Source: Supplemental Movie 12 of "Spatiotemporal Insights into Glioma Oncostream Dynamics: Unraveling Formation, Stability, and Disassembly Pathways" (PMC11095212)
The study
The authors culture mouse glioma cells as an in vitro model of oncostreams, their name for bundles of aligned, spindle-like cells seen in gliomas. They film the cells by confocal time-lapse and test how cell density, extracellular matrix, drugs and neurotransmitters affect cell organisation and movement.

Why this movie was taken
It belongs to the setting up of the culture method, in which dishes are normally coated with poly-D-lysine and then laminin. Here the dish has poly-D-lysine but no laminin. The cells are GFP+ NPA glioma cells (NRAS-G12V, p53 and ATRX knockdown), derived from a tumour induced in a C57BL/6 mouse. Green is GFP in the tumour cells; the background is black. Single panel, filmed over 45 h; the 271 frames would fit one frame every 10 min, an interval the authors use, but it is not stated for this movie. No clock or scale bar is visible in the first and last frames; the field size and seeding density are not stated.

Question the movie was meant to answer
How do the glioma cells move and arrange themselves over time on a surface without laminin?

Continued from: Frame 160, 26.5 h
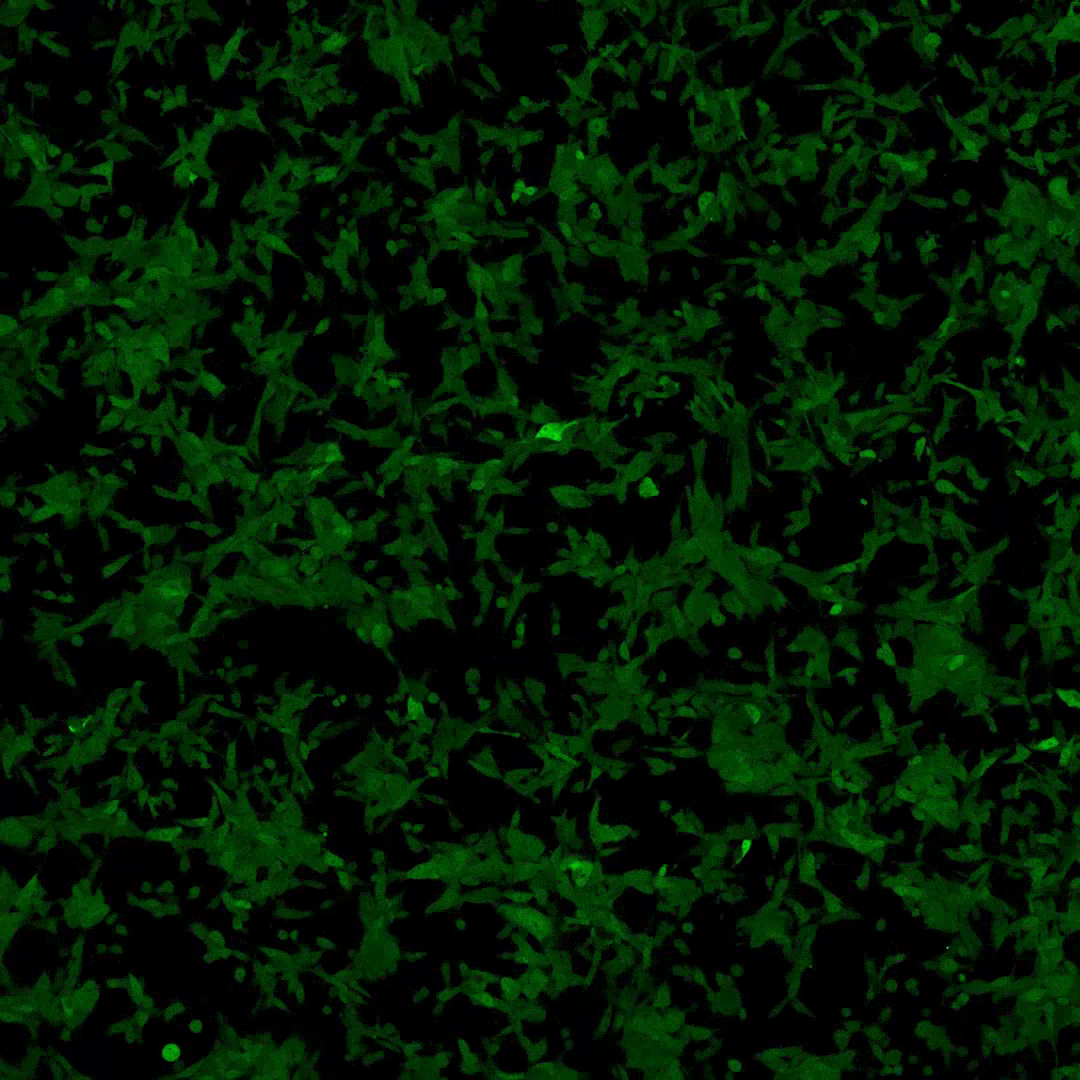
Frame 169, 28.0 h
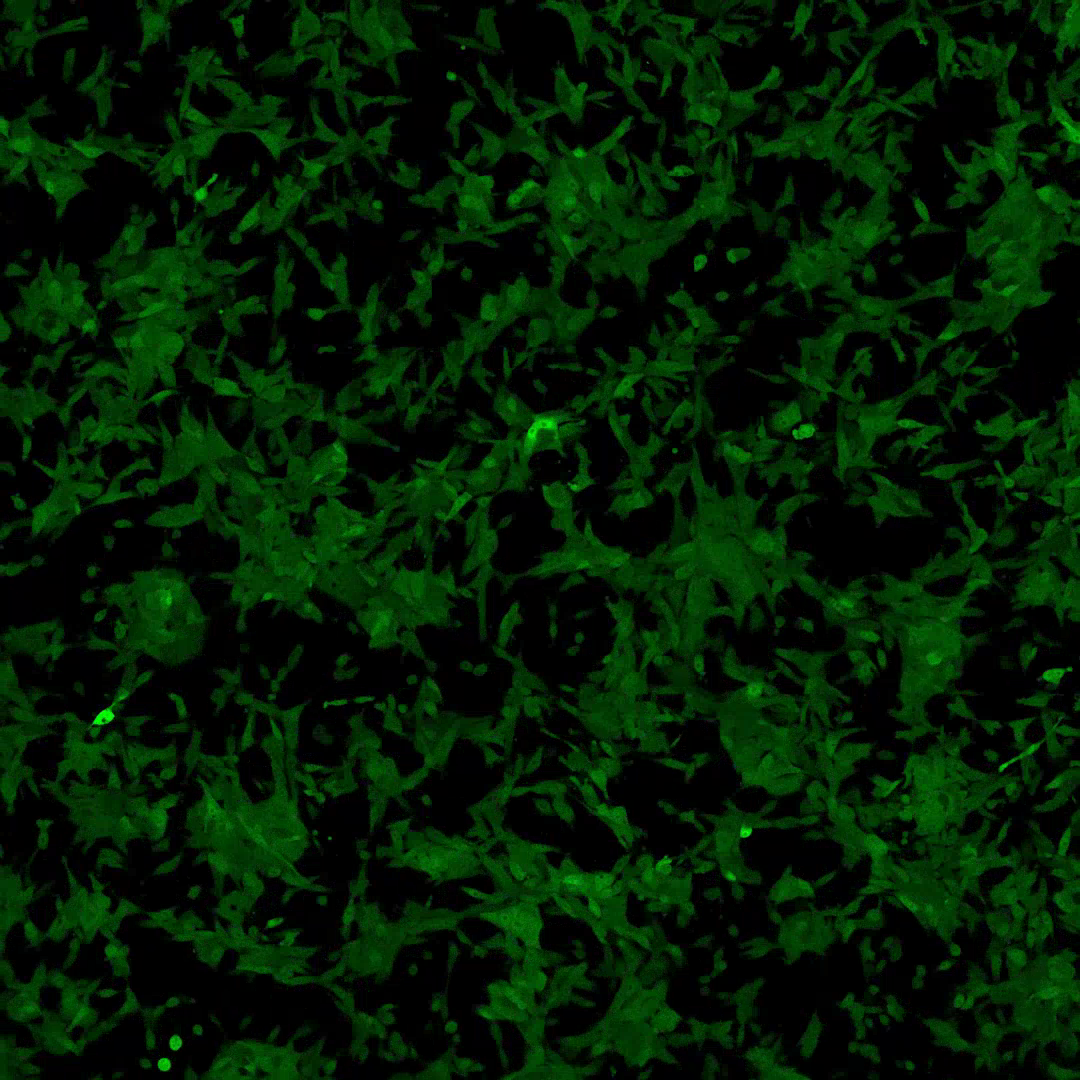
The glioma cells are joining patches into a loose network even as some links break. The largest connected group grows from about a third of the covered area at 26.5 h to most of it by 28.0 h, and total coverage still rises, to about 54%. Cells also settle: about half of cell bodies now lie within a quarter of a cell diameter of a previous position after ten minutes, against a third at 24 h, probably because neighbours hold them.

Links can still fail. By about 27.3 h the outer end of the left-hand band has become a compact, rounded cluster, while the remainder stays a broad patch of touching cells. On the other side of the field, cells around a bare gap leave a cleaner, rounder hole by 27.5 h, and one broad cluster narrows. Cell–cell cohesion and actomyosin tension probably round up groups and stretch their bridges until poorly gripped cells let go; active migration out of the bridges would look similar.

Single cells remain plastic. Near one edge of the field, a bright compact cell draws into a long thin spindle from about 27.3 h, while another short bright spindle rounds up in place by 27.0 h. The bright round cell near another edge divides: a smooth sphere at 26.7 h becomes lobed and blebbed at 26.8 h and two similar touching spheres by 27.2 h, which part by 28.0 h. No shared orientation has emerged.

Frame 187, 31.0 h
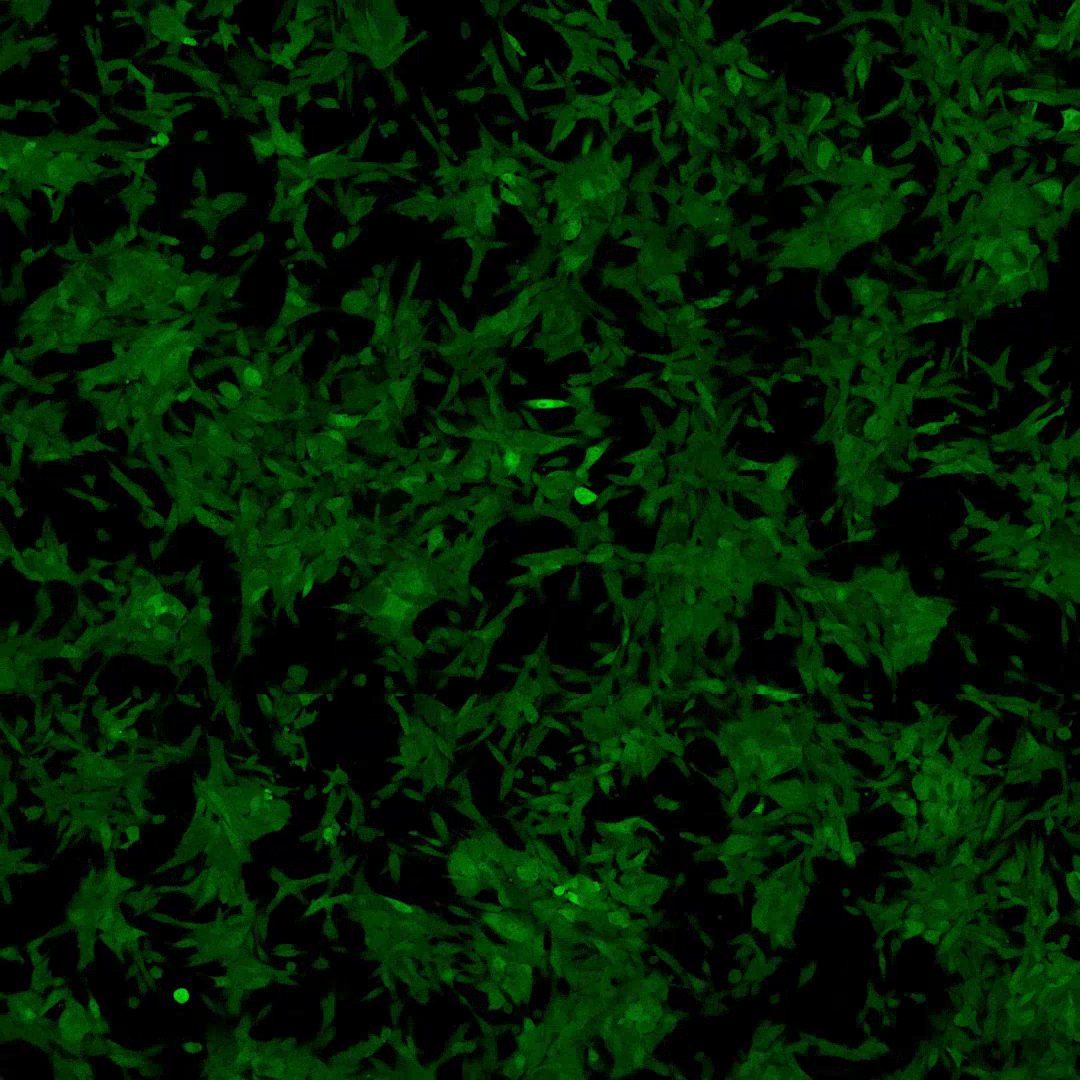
The glioma cells now form one broad, loose network and are still filling in, not merely rearranging: coverage rises from about 54% to 60% of the field, and densely filled regions grow from about a fifth to a third of it. Spreading, division and perhaps the settling of loosely held cells could all contribute. Movement falls further, with about 60% of cell bodies within a quarter of a cell diameter of a previous position after ten minutes, so network membership probably restrains cells through neighbour contact and growing adhesion.

Groups inside the network remain fluid. Near the upper left, neighbouring clusters join into one broad patch by about 29.5 h, and cells between it and the central patches form a more continuous sheet. Meanwhile the compact cluster on the lower left becomes ragged and sends cells outward, so its rounding was reversible. On the right, cells occupy part of an earlier gap while a wider one opens beside them.

The central bright cell's arc is already two separate bodies by 28.3 h without rounding up first, so overlapping cells parting is likelier than division; one ends as a spindle, the other compact. The bright rounded cell nearby enlarges from a small spot after about 28.7 h, probably by moving into focus. One daughter of the earlier division near the lower edge shifts without spreading, suggesting loose attachment. Some neighbouring spindles are parallel, but orientations still differ between patches.

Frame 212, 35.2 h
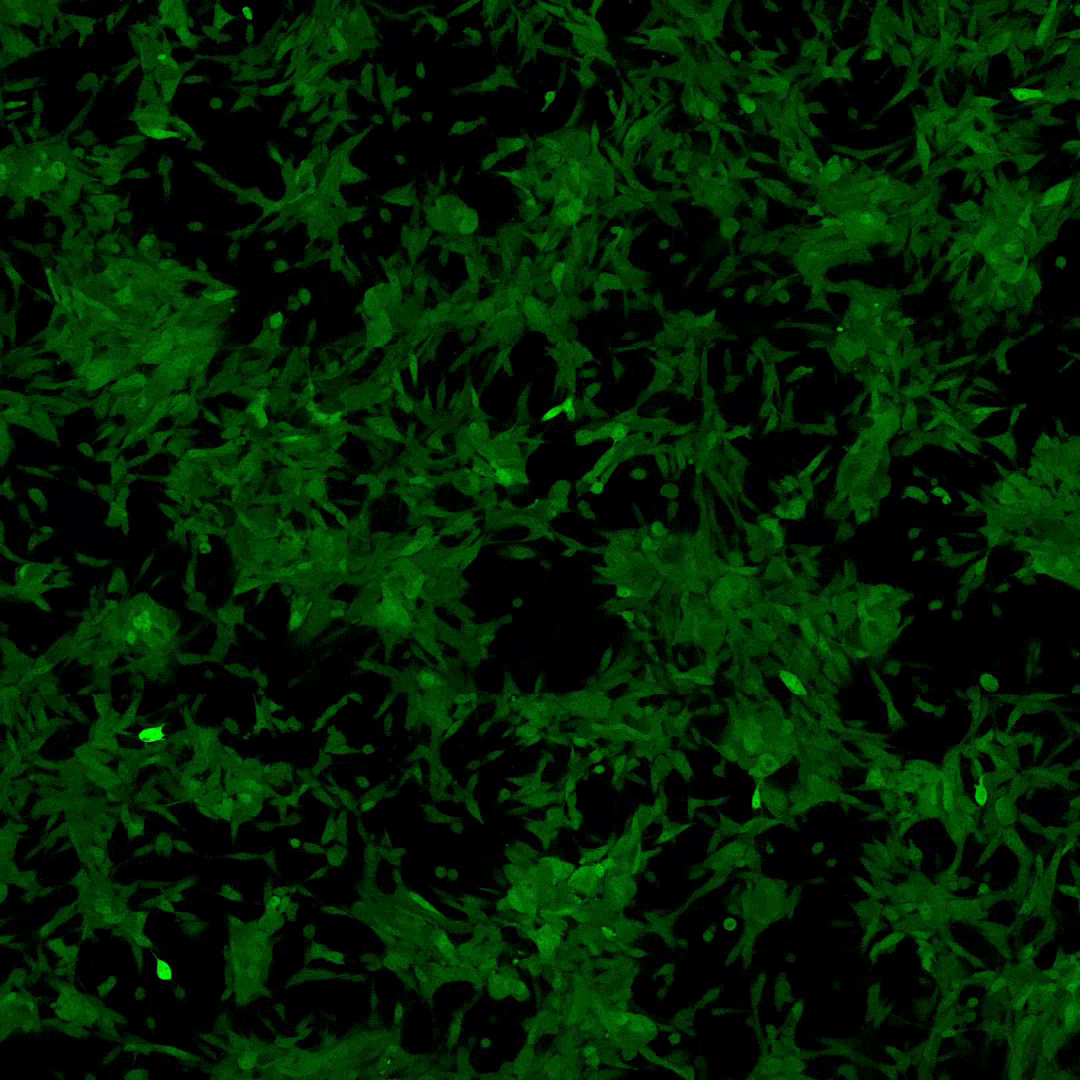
The glioma network passes its peak and begins to open. Coverage tops out at about 61% around 33 h and has slipped to 58% by 35.2 h, after rising since the first hours, while the remaining patches become denser and sharper-edged. The clearest case is central: thin cell bridges still crossed small gaps at 31.0 h, thinned by 33.0 h and had cleared into one wide gap by 33.8 h, which then persisted (its straight lower edge follows an image seam). To its right, a broad angular cluster drew in toward the neighbouring patch and rounded by about 33 h; the upper-left patch also became more compact. Cell–cell cohesion plus actomyosin tension probably outcompetes grip on poly-D-lysine once the network is well connected and can pull across long distances, though directed crawling into patches could contribute. Small round cells left in the gaps may be poorly attached or dying.

Above the central-right patch, spindles form a roughly parallel strand from about 33 h, probably aligned by tension along a bridge; it remains local, not a stream.

The bright round cell near the lower edge elongated by 33.0 h and later became a teardrop with a thin process, so its weak attachment was not permanent.

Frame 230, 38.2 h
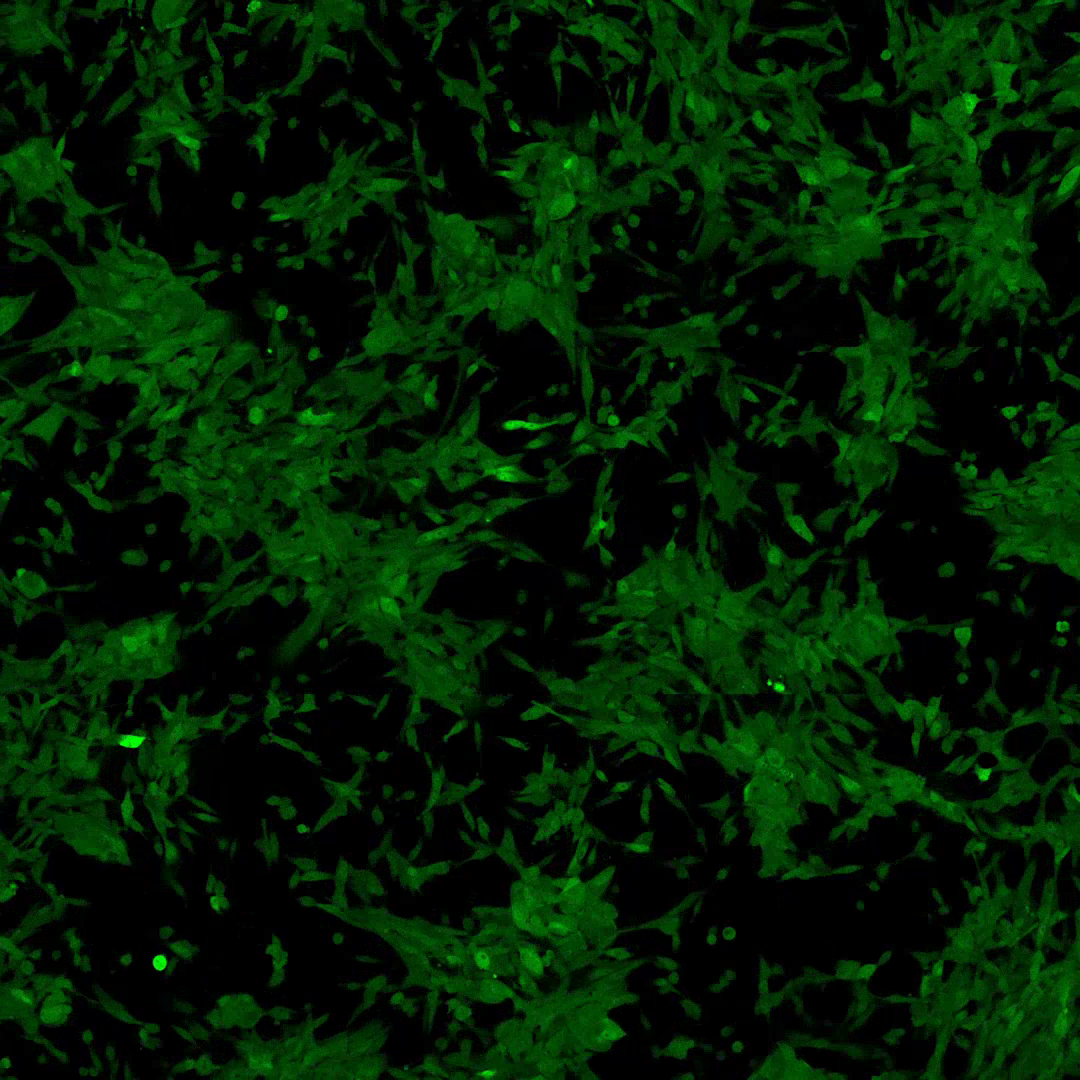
The glioma network is breaking up into separate masses. Coverage falls from about 58% to 52%, and the largest connected group shrinks from nearly 90% of the covered area to about half, as links fail faster than patches join. The strand of spindles above the central-right patch thinned and broke by about 37.7–38 h, so that alignment was temporary. The band beneath the central gap also lost its left-hand connection, so the gap now opens into the space below. The upper-left and central-left patches remain joined as one diagonal mass.

Some clusters still merge. Below the central-right patch, a small cluster on a thin bridge moved up and joined it between about 35.7 and 37.2 h, forming a blunt tongue. Pulling through the bridge by actomyosin could do this, as could collective crawling. Loss of bridges and shrinking patches together fit tension winning over adhesion; cells leaving the focal plane may add to the loss of area.

A bright cell in the central-right patch, partly cut off by an image seam, became knobbly at 37.5 h and several small, intense bodies by 37.7–38.2 h, favouring death by fragmentation over division. The teardrop cell near the lower edge rounded up by 37.2 h, so its grip was again reversible.

Elongated cells line up along a new strand toward the right, but neighbouring patches still differ in orientation.

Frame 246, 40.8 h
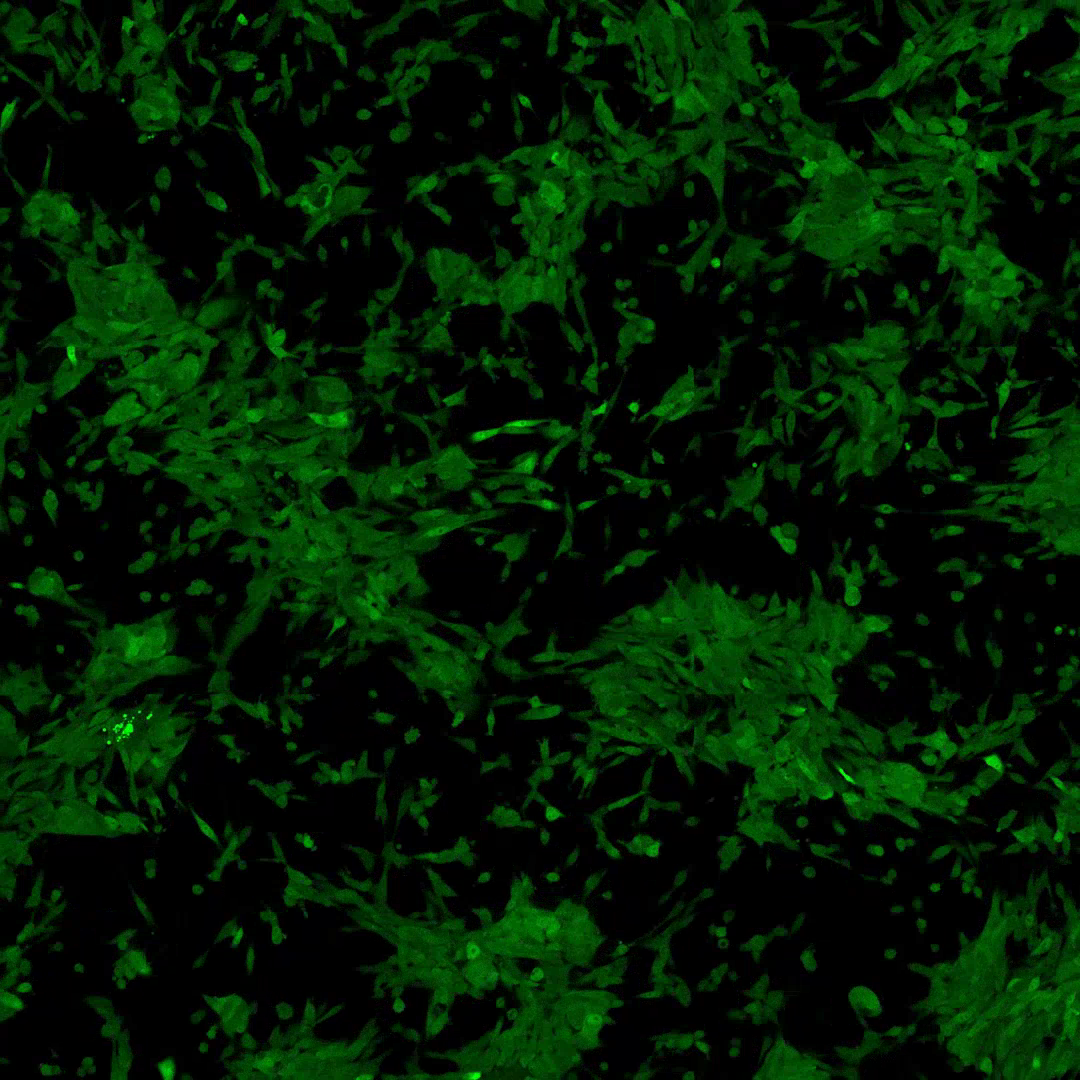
The glioma cells keep condensing into separate patches, and strands between patches keep failing. The central-right patch has become denser and has drawn in most of its blunt tongue. The new strand toward the right has broken before reaching the lower-right patch, which now has a sharper margin, so that alignment was also temporary. In the upper right, one cluster kept a thin process extended toward the cluster above until about 40 h, then lost it, leaving a gap with scattered cells. Actomyosin tension and cell–cell cohesion probably still exceed grip on poly-D-lysine, although cells crawling out of the bridges could contribute.

Consolidation is uneven: that same cluster has loosened into a more ragged group. In the left-hand patch, an intensely GFP-bright cell stayed compact until 40.3 h, then became a spray of small bodies by 40.8 h, strongly suggesting death by fragmentation, probably apoptosis.

Beside the diagonal mass, several spindles lie roughly parallel, and patch edges bear locally aligned processes, but no shared direction links the patches.

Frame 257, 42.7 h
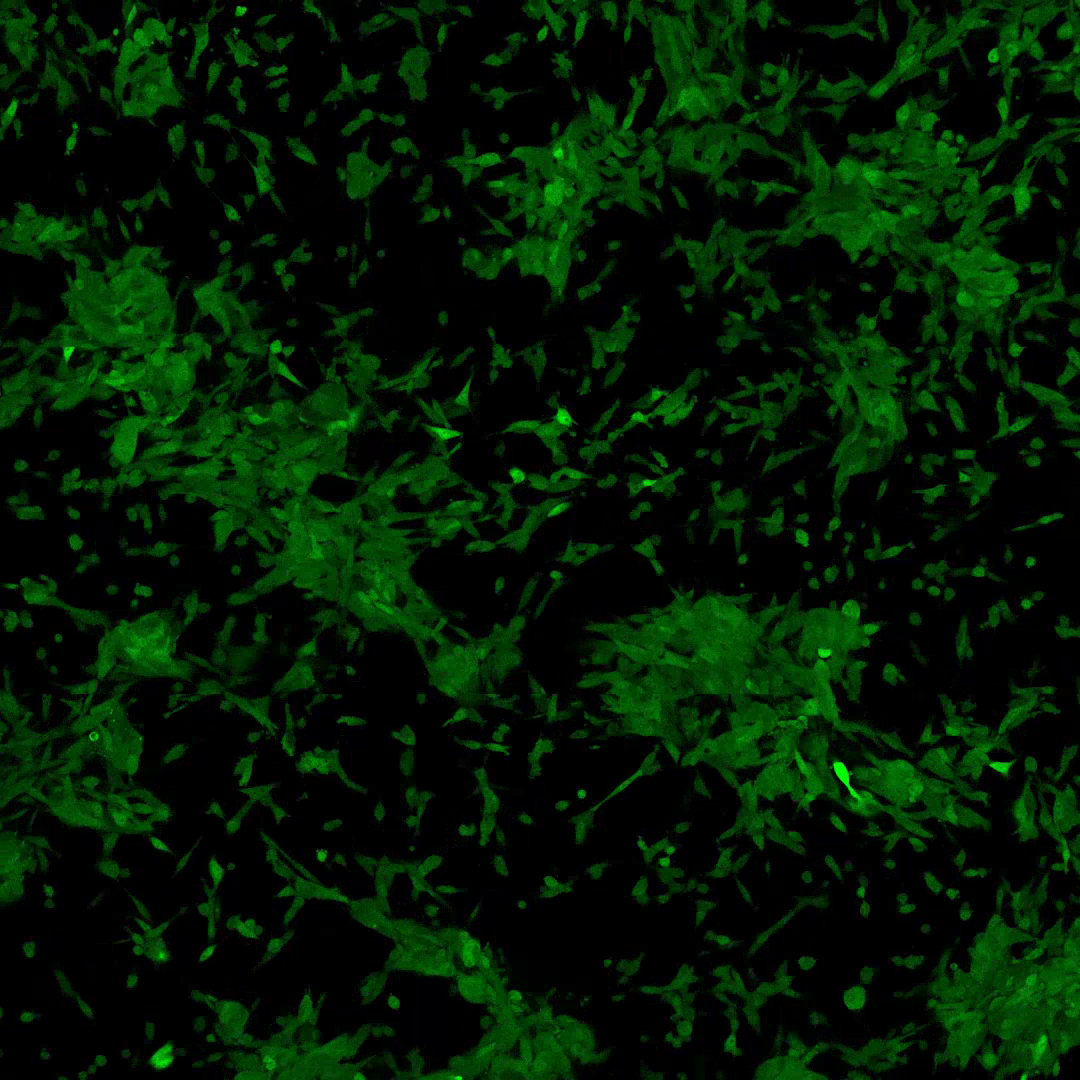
The glioma patches are still losing ground, both by slow withdrawal and by sudden failure. The lower-central patch drew in its upper spikes gradually from about 40 h, shrinking through 42.5 h, and then lost its right-hand part within a single ten-minute step, leaving a narrow, bent strand at 42.7 h. That speed suggests tension releasing once adhesions fail, more than cells crawling away one by one. The patch at the right edge behaved similarly: it shrank in steps from about 40.8 h and had nearly left the field by about 42 h, though its destination is unseen. A strand below the diagonal mass blurred from about 41.2 h, detached from that mass by about 41.7 h and became a dim body near the left-hand patch, as if it had peeled off the surface and lifted out of focus.

While patches shrink, more isolated cells lie in the gaps, so break-up sheds single cells as well as compacting groups. In the left-hand patch, the fragments at the suspected death dwindled until little but a ring-like body remained at 42.7 h, supporting that reading; neighbours may have engulfed them, or they dispersed. The bright central spindles shortened into separate, variously pointed cells, so alignment again proved temporary.

